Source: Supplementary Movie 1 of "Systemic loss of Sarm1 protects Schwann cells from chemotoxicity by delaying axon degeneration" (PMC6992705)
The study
The authors cut peripheral sensory axons of the lateral line with an ultraviolet laser in living, anaesthetised zebrafish larvae, and test how whole-animal loss of Sarm1, a protein involved in axon degeneration, affects axons, Schwann cells and macrophages.

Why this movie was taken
It is the wild-type specimen in a set of three; the companion movies show Sarm1 and Erbb2 mutants (Erbb2 mutants lack Schwann cells along these axons). The larva is a 4-day-old Tg[SILL:mCherry; Mfap4-memEGFP] double transgenic. Red is mCherry in lateral-line sensory axons; green is membrane-targeted EGFP in macrophages. Single panel; proximal is left and distal is right of the cut. One frame every 5 min, 156 frames, about 13 h. No clock or scale bar is visible in the two frames supplied, and the delay between cut and first frame is not stated. The genotype comes from the file number and caption, not from a label in the image; playback direction is not confirmed.

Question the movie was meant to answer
How do macrophages and axons behave around a laser cut in a wild-type nerve over several hours?

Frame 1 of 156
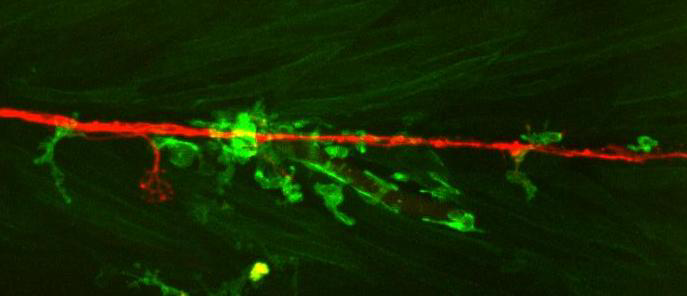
The posterior lateral line nerve, which carries signals from skin hair cells to the hindbrain, is probably already reconnected here, because the file runs backwards. Muscle background brightens through the file, whereas bleaching dims it in both companion movies, and the mCherry tip that retreats toward the cut at constant speed is a regrowing axon front. Frame 1 is therefore the end, about 775 min into imaging; times below count forward from the last frame. In other work, loss of the survival factor NMNAT2 activates Sarm1, which fragments severed axons (PMC7611775), and Schwann cells, unlabelled here, guide regrowth (PMC4457030).

Beyond the cut the mCherry bundle is continuous but thinner than the proximal nerve, as expected of axons that have regrown, with one lump that may be leftover debris. Macrophages form a dense mass straddling the repaired cut, so overlap could mean contact or only cells stacked in depth. Others line a fibre-shaped region of faint haze ventrally and distally, probably damaged muscle, so the attracting signal may not come from axons alone. A very bright body positive in both channels lies ventrally, beside a macrophage. The proximal side branch ends in an intact-looking arbor.

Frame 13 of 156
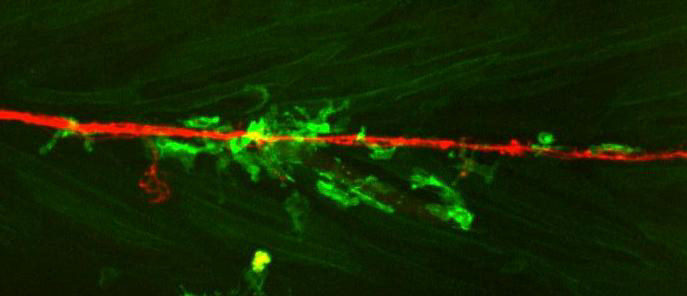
Macrophages regather on the repaired cut during the last hour of recording. In real time, from about 715 to 775 min, branched cells spread along both sides of the nerve draw together into a compact mass that straddles it, covering the junction between thick proximal and thinner distal axons. They may be tidying residual debris, since short mCherry-positive strands lie beside the junction when it is exposed, although these could also be stray sprouts.

The regrown distal bundle stays continuous and slightly beaded throughout, so the new axons persist rather than die back. Far distally a fine strand briefly leaves the bundle on its ventral side, perhaps a sprout exploring off the main path.

A macrophage carrying an mCherry spot moves distally and dorsally until its processes spread over the lump still sitting on the bundle, which suggests that some debris handling continues beside living axons. Other macrophages keep lining the hazy, fibre-shaped region below the nerve, supporting damaged muscle as a second target. The very bright body ventrally stays put.

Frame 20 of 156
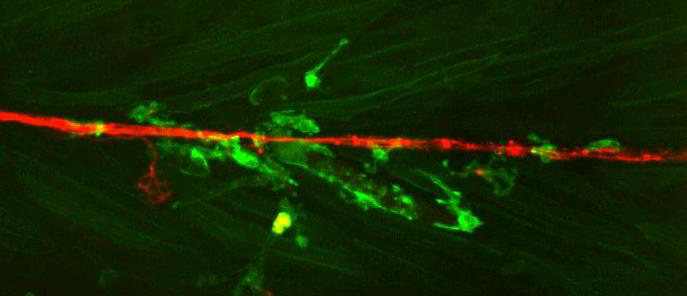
Macrophages begin to return to the cut once the regrown axons have crossed the field. From about 680 to 715 min, cells from the ventral side close over the junction, hiding a hooked mCherry end and a separate spot that were exposed at the start; these may be a stray axon tip and debris. The distal bundle is beaded but continuous out to the far edge, so the new axons are holding, and the proximal branch keeps its arbor.

Traffic also runs outward. A dorsal macrophage, its body at the end nearer the nerve, elongates and crawls away through the muscle until it leaves view. The very bright body, positive in both channels, drifts a short way farther from the nerve beside faint macrophage processes and then stops; it is probably cargo in or beside a macrophage that has moved off from the wound.

Distally, the macrophage with an mCherry spot lingers just below the bundle, reaching processes up to it. Others remain along the presumed damaged fibre, so that site holds macrophages while numbers at the cut are low.

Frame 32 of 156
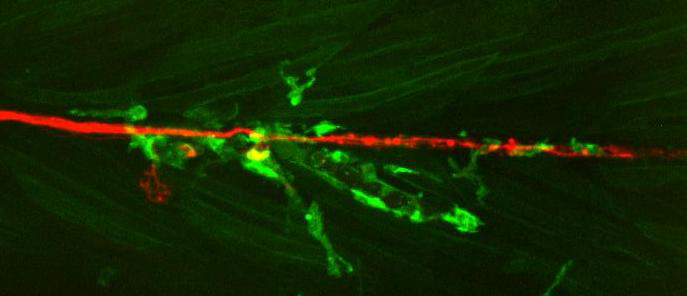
Regenerating axons reach the far end of the field. At about 620 min the distal bundle still fades out short of the edge; a tapering mCherry tip then advances steadily and reaches the edge by about 670 min. In other lateral-line nerves pioneer axons are followed closely by others at a constant rate (PMC3780720), and the stretch behind the tip is likewise continuous.

Macrophages meanwhile carry material out of the wound. The very bright body, which lies against the junction at 620 min, moves ventrally from about 630 min along a macrophage process and is well clear of the nerve by 660 min. A second macrophage loaded with mCherry leaves the proximal side of the cut, slides past the arbor and goes off ventrally by about 675 min; the arbor stays intact, so its cargo more likely came from the wound. An mCherry spot also appears in a macrophage below the distal bundle and remains, perhaps newly taken debris.

Just proximal to the cut, mCherry axons arch over a hollow throughout, probably because the regrown fibres run around something unlabelled there.

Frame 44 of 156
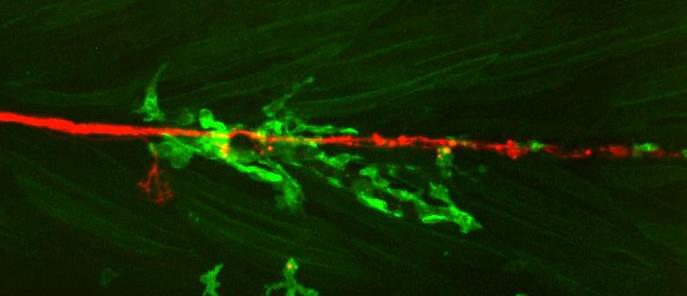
Regenerating axons grow through the last debris field. From about 560 to 620 min a thin, slightly wavy mCherry tip extends beyond the central lump, and the coarse clumps and faint stretches ahead of it give way to a continuous strand. The bundle already laid down is knobbly, probably new axons running past leftover fragments, while the proximal nerve and arbor stay intact.

Macrophages work along this stretch rather than blocking it. One creeps proximally along the nerve and meets the advancing axons; another carries an mCherry spot distally, passing from the ventral to the dorsal side of the bundle, which suggests local debris uptake.

At the cut, the response is resolving: macrophage-covered area falls by about half in this hour, and ventral cells leave view, one with an mCherry speck. The axon arch stays over its unlabelled hollow. At about 595 min a compact, very bright body becomes visible beneath the junction within one 5-min step, probably cargo gathered by macrophages or brought in from another depth. Macrophages stay along the presumed damaged fibre, so the two sites clear at different times.

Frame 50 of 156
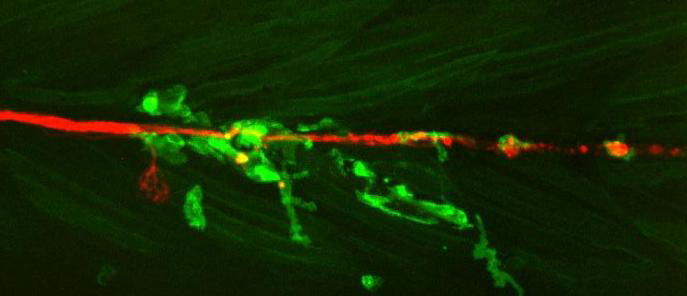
Debris and regrowth meet in the distal nerve. A macrophage wraps the large far axon clump at about 530 min, slides over it and leaves distally by about 545 min. The clump then fades and is almost gone by about 560 min, mostly after that cell has moved on. Engulfment of part of it is possible, but fading in place also fits breakdown inside the nerve; in other lateral-line work axonal swellings shrink, break down or fade uniformly, with Schwann cells shaping the outcome (PMC11581001). Meanwhile thin regrowing axons push out past the central lump, and the bundle behind them is continuous.

At the cut, macrophage membrane that fills the hollow under the axon arch draws back and the hollow reopens. A compact mCherry-rich body at the cluster's ventral edge shifts proximally, most likely cargo inside a mobile macrophage.

Macrophages are dispersing. One carrying an mCherry speck detaches from the cluster's ventral edge and moves away until it nears the edge of view, two others retreat ventrally, and another leaves the group along the presumed damaged fibre. The proximal nerve and arbor remain intact.

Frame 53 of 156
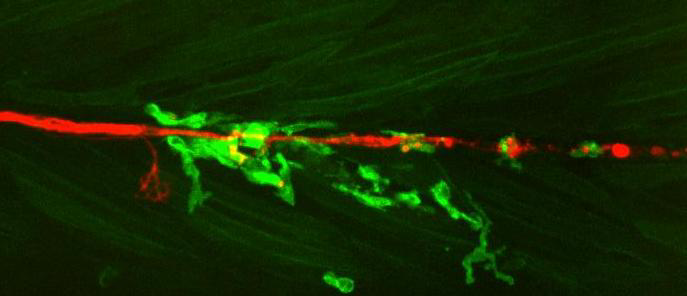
A macrophage takes on the largest axon remnant. From about 515 to 530 min it comes along the nerve from the proximal side with small mCherry specks beside it, touches the rounded clump and spreads around it within about 10 minutes. The clump keeps its size and brightness over this time, so wrapping alone is not yet clearance. It was round before the cell arrived, so axon collapse came first. Just beyond the central lump a faint mCherry thread lengthens, and the bundle behind it is continuous, so regrowing axons are still advancing.

At the cut, an mCherry strip along the hollow draws together into a compact body while macrophage membrane overlaps it; this is more likely cargo being packed in a macrophage than an axon withdrawing.

Some macrophages pull away. A cell stretched from the nerve near the arbor detaches within about five minutes and shortens below it, and a speck-bearing cell extends a long process ventrally from the cluster. Dorsally, macrophages lying along the nerve round up. The proximal nerve and arbor show no damage from these contacts.

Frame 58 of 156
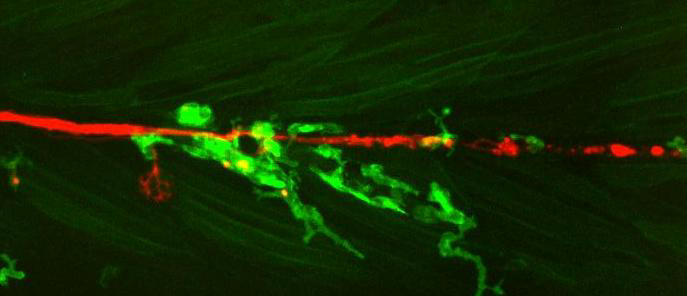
Regrowing axons fill in the last weak stretch before the central lump. At about 490 min the distal bundle has faint breaks near its far end; by about 515 min these are mostly bridged. The fragments beyond still age: the large far clump, at first drawn out along the nerve, rounds up with no macrophage on it, so its compaction is not caused by contact.

One macrophage leaves the debris beside the central lump and crawls distally along the nerve toward that clump. Another, compact and overlapping mCherry at the bundle's far end, withdraws a dorsal process and spreads along the axons, perhaps gathering fragments from among the new fibres.

At the cut, macrophages close over the hollow beneath the axon arch, and a compact mCherry spot in the cluster stretches into a strip, as expected of cargo in a moving cell. A long ventral process persists for about 20 minutes and then retracts within five, its cargo staying at the cluster. Along the presumed damaged fibre, macrophages keep reshaping. An mCherry-carrying macrophage below the proximal nerve leaves view, possibly exporting debris.

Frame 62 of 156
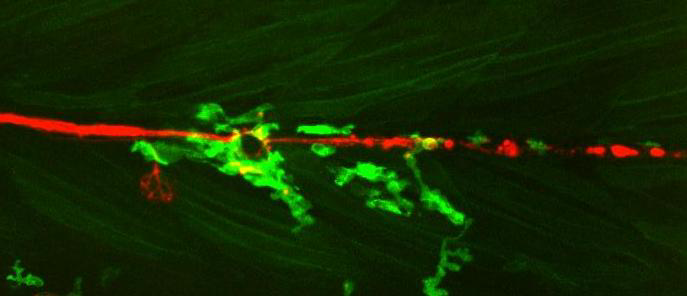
Regrown axons and macrophages now share the far end of the bundle. From about 470 to 490 min the strand from the cut is continuous up to this end, past which only separate remnants remain, while the proximal nerve and arbor stay intact. A round, macrophage-rimmed mCherry body there, probably a phagosome, is seen for about five minutes; a compact macrophage then occupies the spot and raises a dorsal process, as if the fragment had been taken in, although rotation out of view is possible. The outermost fragments shrink and separate further with little macrophage contact.

Macrophages on the presumed damaged fibre lengthen along it, so muscle attracts many cells at this stage.

At the cut, a ventral process lengthens steadily while its mCherry speck stays near the base. Cargo spots in the cluster round up and then separate, and a dorsal cell spread toward the nerve rounds up. The hollow stays open. Below the intact proximal nerve, an mCherry-carrying macrophage appears ventrally and moves proximally, away from the cut, so at least one loaded cell is travelling outward.

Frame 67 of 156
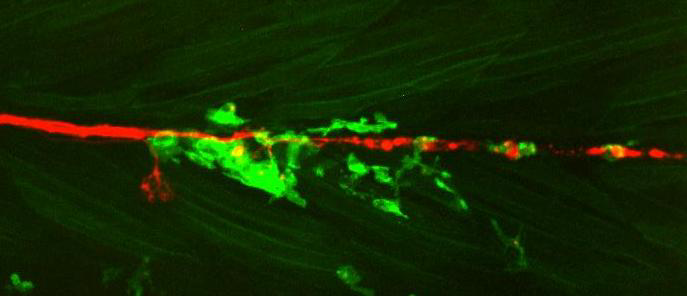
Macrophages shift from the axons to the neighbouring muscle while regrown axons bridge the cut. From about 445 to 470 min a thin mCherry strand runs unbroken from the stump to the distal bundle; spreading macrophages mask it at first and then uncover it. A finer mCherry strand bordering the hollow becomes dotted, so it may be a failing side sprout or engulfed material.

Macrophage signal ventral and distal to the cut roughly doubles between about 440 and 480 min, as small separate profiles join into larger cells lying along the fibre-shaped region. This is late for simple attraction to axon debris and suggests that the muscle itself is being cleared, though nothing here reports fibre death directly.

Distally, macrophages that flank the clump beyond the bundle and partly wrap the large far clump move off, leaving both in place; the far clump barely changes in area, so this visit does not clear it. A macrophage extends proximally from the cluster beside the branch to the arbor, and both stay intact, arguing against indiscriminate attack on axons.

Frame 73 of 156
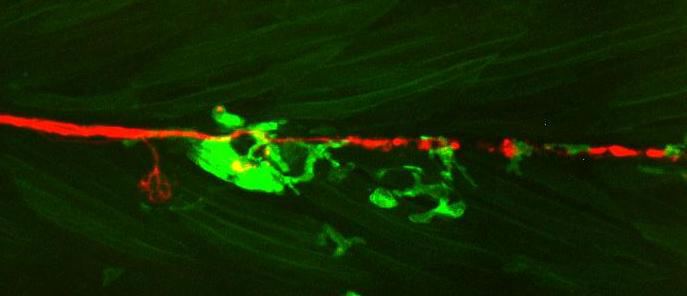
Regrowing axons extend past the cut into the debris. From about 415 to 445 min the thin strand across the former gap stays continuous, and beyond it the separate lumps of the nearer distal nerve are progressively joined by mCherry. The lumps neither move nor round up again, so new fibres growing among them explain this better than fragments rejoining. Farther out, the stretch between the central and far clumps holds only fine dots, showing how much of the severed axon has been lost ahead of regrowth.

Macrophages loosen their grip on the wound. The compact cluster sends a cell proximally to the side branch without harming the arbor, and another spreads from the cluster along the top of the bundle, then shortens away from it. One stretched across the fine distal dots gives way to a cell on the large far clump, which persists.

Beside the hollow, looping macrophage membrane around an mCherry spot opens to show a fine strand, either a side sprout or cargo. Branched cells along the presumed damaged fibre separate into smaller profiles, and a ventral macrophage retreats.

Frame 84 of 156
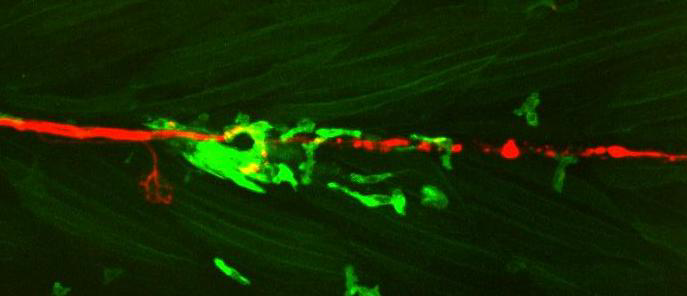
Regenerating axons secure their bridge across the cut. At about 360 min mCherry beyond the stump is beaded and partly masked by macrophages; from about 380 min it is one continuous thin strand, and it stays so to 415 min. In the kymograph a second front follows the first by roughly 45 min, as in the pioneer-then-follower pattern described for this nerve (PMC3780720).

Degeneration is meanwhile completing ahead of them: between the central lump and the far clump the remaining mCherry falls to fine dots. The central lump, bare and peaked at first, is revisited by a macrophage without being removed.

Macrophages patrol through as well as stay. A speck-bearing one arrives from the dorsal side, crosses the nerve and leaves ventrally within about 45 minutes. Another with an mCherry speck moves along the proximal nerve toward the cut, leaving nerve and arbor intact. Cluster cells spread over the strand withdraw, one reaching ventrally on a long process, and the axon arch around the hollow is exposed. Along the presumed damaged fibre, elongated macrophages take on branched shapes.

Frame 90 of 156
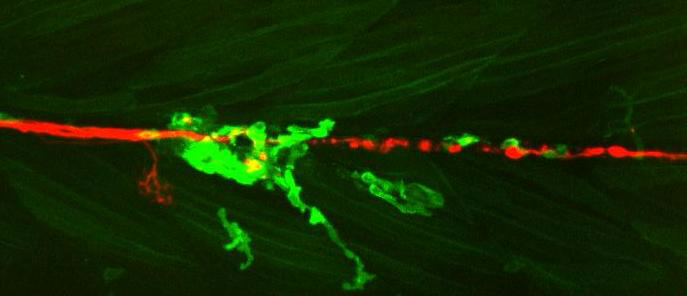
Severed axons break apart distally just as new axons cross the gap. At about 330 min a thin mCherry thread still ties the central lump to the far clump; it thins and snaps into dots by about 350 min, and the lump draws up into a peak, as if released from tension. This fits late Wallerian fragmentation, presumably Sarm1-driven.

A macrophage caps the lump and another sits on the thread as it fails. Both then leave, one dorsally and one ventrally, so pulling or nibbling may have helped, but the lump itself is not removed.

Near the cut, a row of fine mCherry dots beyond the stump becomes traceable as a faint strand by about 340 to 360 min, though spreading macrophages hide parts of it. Beaded regrowing axons explain its lengthening better than debris.

A ventral chain of macrophages parts, one cell retreating and another piece briefly free of the cluster. A speck-bearing macrophage with fine processes on the far nerve withdraws dorsally. Macrophages along the presumed damaged fibre separate from a thin, hollow profile into elongated cells.

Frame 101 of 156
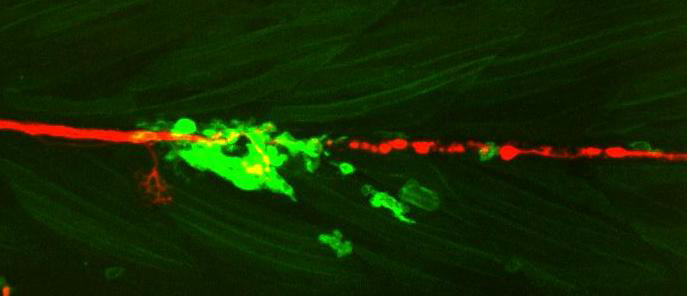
The first new axons leave the stump. At about 275 min the gap is nearly bare; by 280 min a thin mCherry thread projects from the top of the arch, and by about 300 min it reaches the nearest debris. Advancing macrophage membrane then hides parts of it, so fine dots seen in the gap by 330 min may be beaded axon, debris or both.

The severed distal axons are in full fragmentation: round, bright lumps are separated by widening gaps near the cut, while the far nerve still holds as thin cords between clumps. A macrophage walks distally over these lumps, overlapping each for some minutes and leaving them in place, which argues that breakdown does not depend on its touch.

At the cut, the descending mCherry strand runs from the arch into the cargo-filled cluster, either a misdirected axon or ingested material. The cluster sends out a ventral process that meets another macrophage within about five minutes, so the chain joins separate cells, and one cell detaches ventrally. Along the presumed damaged fibre, mobile macrophages come and go beside a faint, stationary oval. The proximal nerve and arbor stay intact.

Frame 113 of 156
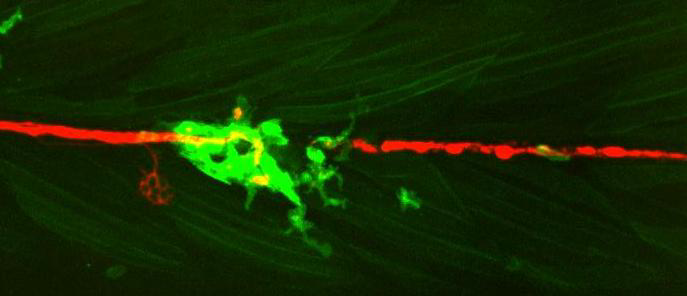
The severed axons fragment. From about 215 to 275 min the long, closely packed distal segments pinch into rounder, separate lumps, first nearer the cut and then farther out, while the far end is still joined. In other larvae fragmentation starts about three hours after axotomy (PMC3780720), which fits, allowing for an unknown delay before imaging. Sarm1 is presumably the driver, but this movie does not test it.

Macrophages pass along the distal nerve while this happens without staying on any one lump, so the break-up looks intrinsic to the axons. Near the cut, a macrophage covering the last mCherry dots branches toward the presumed damaged fibre, then returns, and macrophage membrane there merges with the cluster edge.

A small branched macrophage along that fibre spreads into a thin oval shell by about 255 min, perhaps enclosing something unlabelled. A ventral macrophage touches the cluster, withdraws, and is later reached by a process from it. A slender mCherry-carrying cell skims the arbor, which stays intact.

The descending strand from the stump persists within the cluster. No axon visibly crosses the gap until the very end of this interval.

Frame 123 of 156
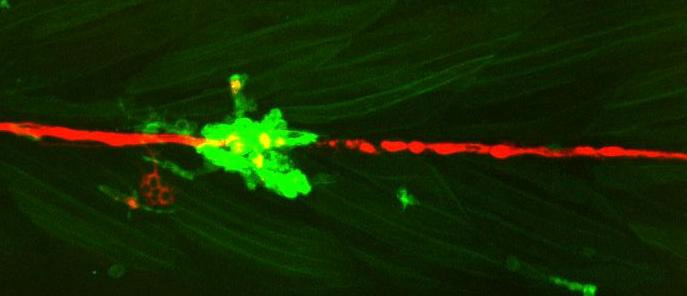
The distal axons start to break up while macrophage coverage at the cut is at its peak. From about 165 to 215 min the bundle tightens into lumps with deepening pinches, and the first clear gap isolates the piece nearest the cut. The far nerve is still continuous, so degeneration begins beside the injury here.

A macrophage emerges from the cluster, rounds up over the nearest fragment and spreads on it, perhaps taking up small pieces; the mCherry dots there become fewer but do not vanish.

Within the cluster, separate mCherry spots come to form a strand descending from the stump. It may be a deflected axon uncovered as cells shift, or an early sprout; ingested cargo cannot be excluded. Membrane that had closed over the centre parts, leaving the hollow, and the cluster spreads proximally over more of the stump. A cargo-bearing cell draws in from the dorsal side.

Recruitment continues: an elongated macrophage crosses the ventral muscle toward the nerve within about 30 minutes, and others join the cluster's ventral tip. A slender mCherry-carrying cell leaves the arbor undamaged. No axon crosses the gap.

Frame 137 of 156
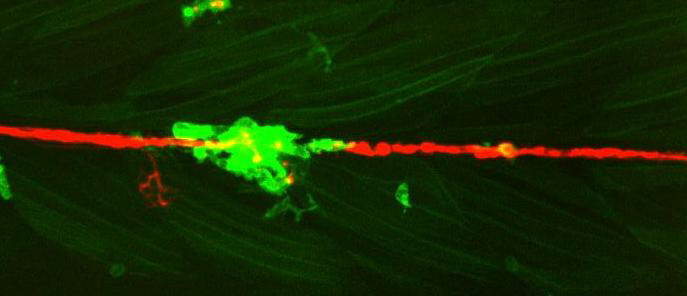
Macrophages are still accumulating, and the cut end of the distal axons begins to come apart. From about 95 to 165 min the macrophage-covered area at the cut grows by about a quarter.

One macrophage leaves the central axon lump at the start, runs proximally along the nerve to the cut end within about 25 minutes and stays on it for about half an hour. When it moves off, that end has become small dots and a detached fragment. Local uptake or pulling is plausible, although axon ends also disintegrate on their own after a cut. The rest of the distal bundle remains continuous, as expected in the lag before Wallerian fragmentation.

Traffic runs both ways. A macrophage already carrying mCherry comes in from the dorsal muscle, stretches processes toward the cluster and joins it. A second cargo-bearing cell leaves the cluster's ventral edge, works past the arbor and departs proximally, so some debris is exported early. The arbor's outline shifts but its stalk persists.

A curved mCherry strand runs from the stump into the cluster and later breaks up into spots, so its identity stays uncertain. No axon crosses the gap.

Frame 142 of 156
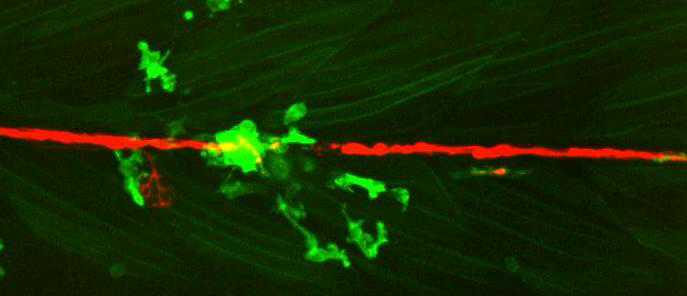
Macrophages converge on the cut. From about 70 to 95 min scattered cells and a compact core become one large cluster covering the stump. A dorsal macrophage stretches down through the muscle and merges with the core's proximal edge within about 20 minutes, while others draw in from ventral and distal positions, so attractive signals from the wound are strong at this time.

One arriving macrophage already carries an mCherry body: it runs proximally beneath the nerve, covers the gap and reaches the cluster within about 15 minutes. Its cargo therefore came from farther distally, perhaps from axon shed there or from another source. Its arrival helps hide the fine mCherry dots in the gap. Another macrophage crawls proximally along the distal nerve and rounds up around an axon lump just as it reaches it; the lump is unchanged, so this is contact, not clearance.

The severed distal axons remain thick and continuous, still in their lag phase, and the arbor survives as a macrophage beside it moves away. The curved mCherry strand at the stump persists inside the growing cluster, perhaps a deflected axon or sprout.

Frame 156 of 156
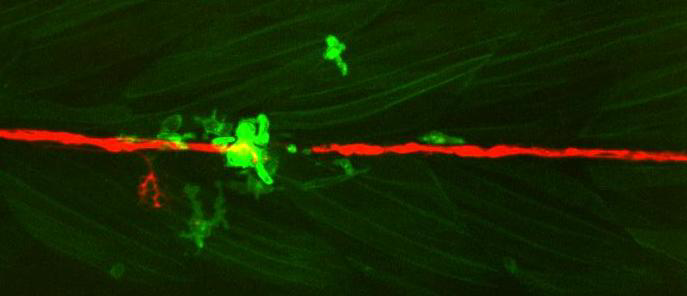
This is the true start of the recording, soon after the cut. The severed distal axons are thick, bright and continuous up to a tapered end, and a clear gap separates them from the stump, so they are in the lag before Wallerian fragmentation. Over the first 70 min only their cut end frays, its taper loosening into fine dots, probably early local degeneration.

Macrophages are being recruited. At first a small core sits on the stump; within about 40 min total macrophage signal in view rises by more than half as cells enter ventrally and dorsally, while the core itself grows little. One macrophage enters along the distal nerve and reaches the cut end in about 35 minutes, passing intact axon without stopping for long. A ventral branched cell with an mCherry speck links to the core and merges into it, so it brings cargo in. From about an hour, another mCherry carrier approaches beneath the distal nerve.

Macrophages also line the proximal nerve, and the arbor is unharmed. A curved strand already leaves the stump inside the core, so it is more likely axon bent by the injury than new growth. No axon bridges the gap.

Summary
The file plays backwards. Muscle background brightens through it but bleaches normally in both companion movies, and its mCherry fronts retreat toward the cut in straight parallel lines, which in real time are axons growing out. The Sarm1 and Erbb2 movies run forwards. Times here count from frame 156.

The severed distal axons stay continuous for nearly three hours apart from a fraying cut end (frames 156 to 123). They pinch into lumps from about 165 to 275 min (frames 123 to 101) and break farther out by 350 min (frame 86). Macrophages gather from the start, cover the cut most fully at about 160 to 280 min, then thin out to a minimum near 620 min (frame 32), with a modest return at the end. New axons leave the stump at about 270 to 280 min, bridge continuously by 380 min (frame 80) and reach the edge of view by about 670 min (frame 22).

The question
Largely answered for this one larva: lag, fragmentation, macrophage build-up and dispersal, then regrowth, all within 13 h. Other lateral-line work gives fragmentation at about three hours and pioneer axons followed by others (PMC3780720). Macrophages arrive before fragmentation, touch many lumps without removing them, and carry mCherry material both into and out of the wound. Whether they speed clearance or regrowth is not tested. The delay between cut and first frame is unknown. In the single Sarm1 mutant movie the distal axons stay thick for 13 h, consistent with Sarm1-driven breakdown here, but one animal each is not proof.

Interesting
1. Axons start regrowing while debris is still plentiful. Two fronts, about 45 min apart, leave the stump by about 315 min and advance at near-constant speed past lumps that persist (frames 101 to 22). In other larvae robust regrowth came only once debris had cleared, about eight hours after the cut (PMC3780720). Confidence is high for the fronts, moderate for regrowth preceding clearance. Label single axons and Schwann cells to see whether growth cones pass beside or through debris.

2. Macrophages collect late in a fibre-shaped region beside the cut (frames 84 to 1). Muscle striations are visible there early but later give way to a faint haze. A laser-damaged fibre being cleared is likely. Confidence is moderate. Test with a muscle membrane reporter and a muscle-only laser control.

3. The large far clump is wrapped by a macrophage at about 525 to 535 min, yet fades mainly after that cell leaves (frames 51 to 44). Schwann cells may finish it; elsewhere they shape how axonal swellings disappear (PMC11581001). Confidence is low. Image Schwann cells and macrophages together with a pH-sensitive axon label.

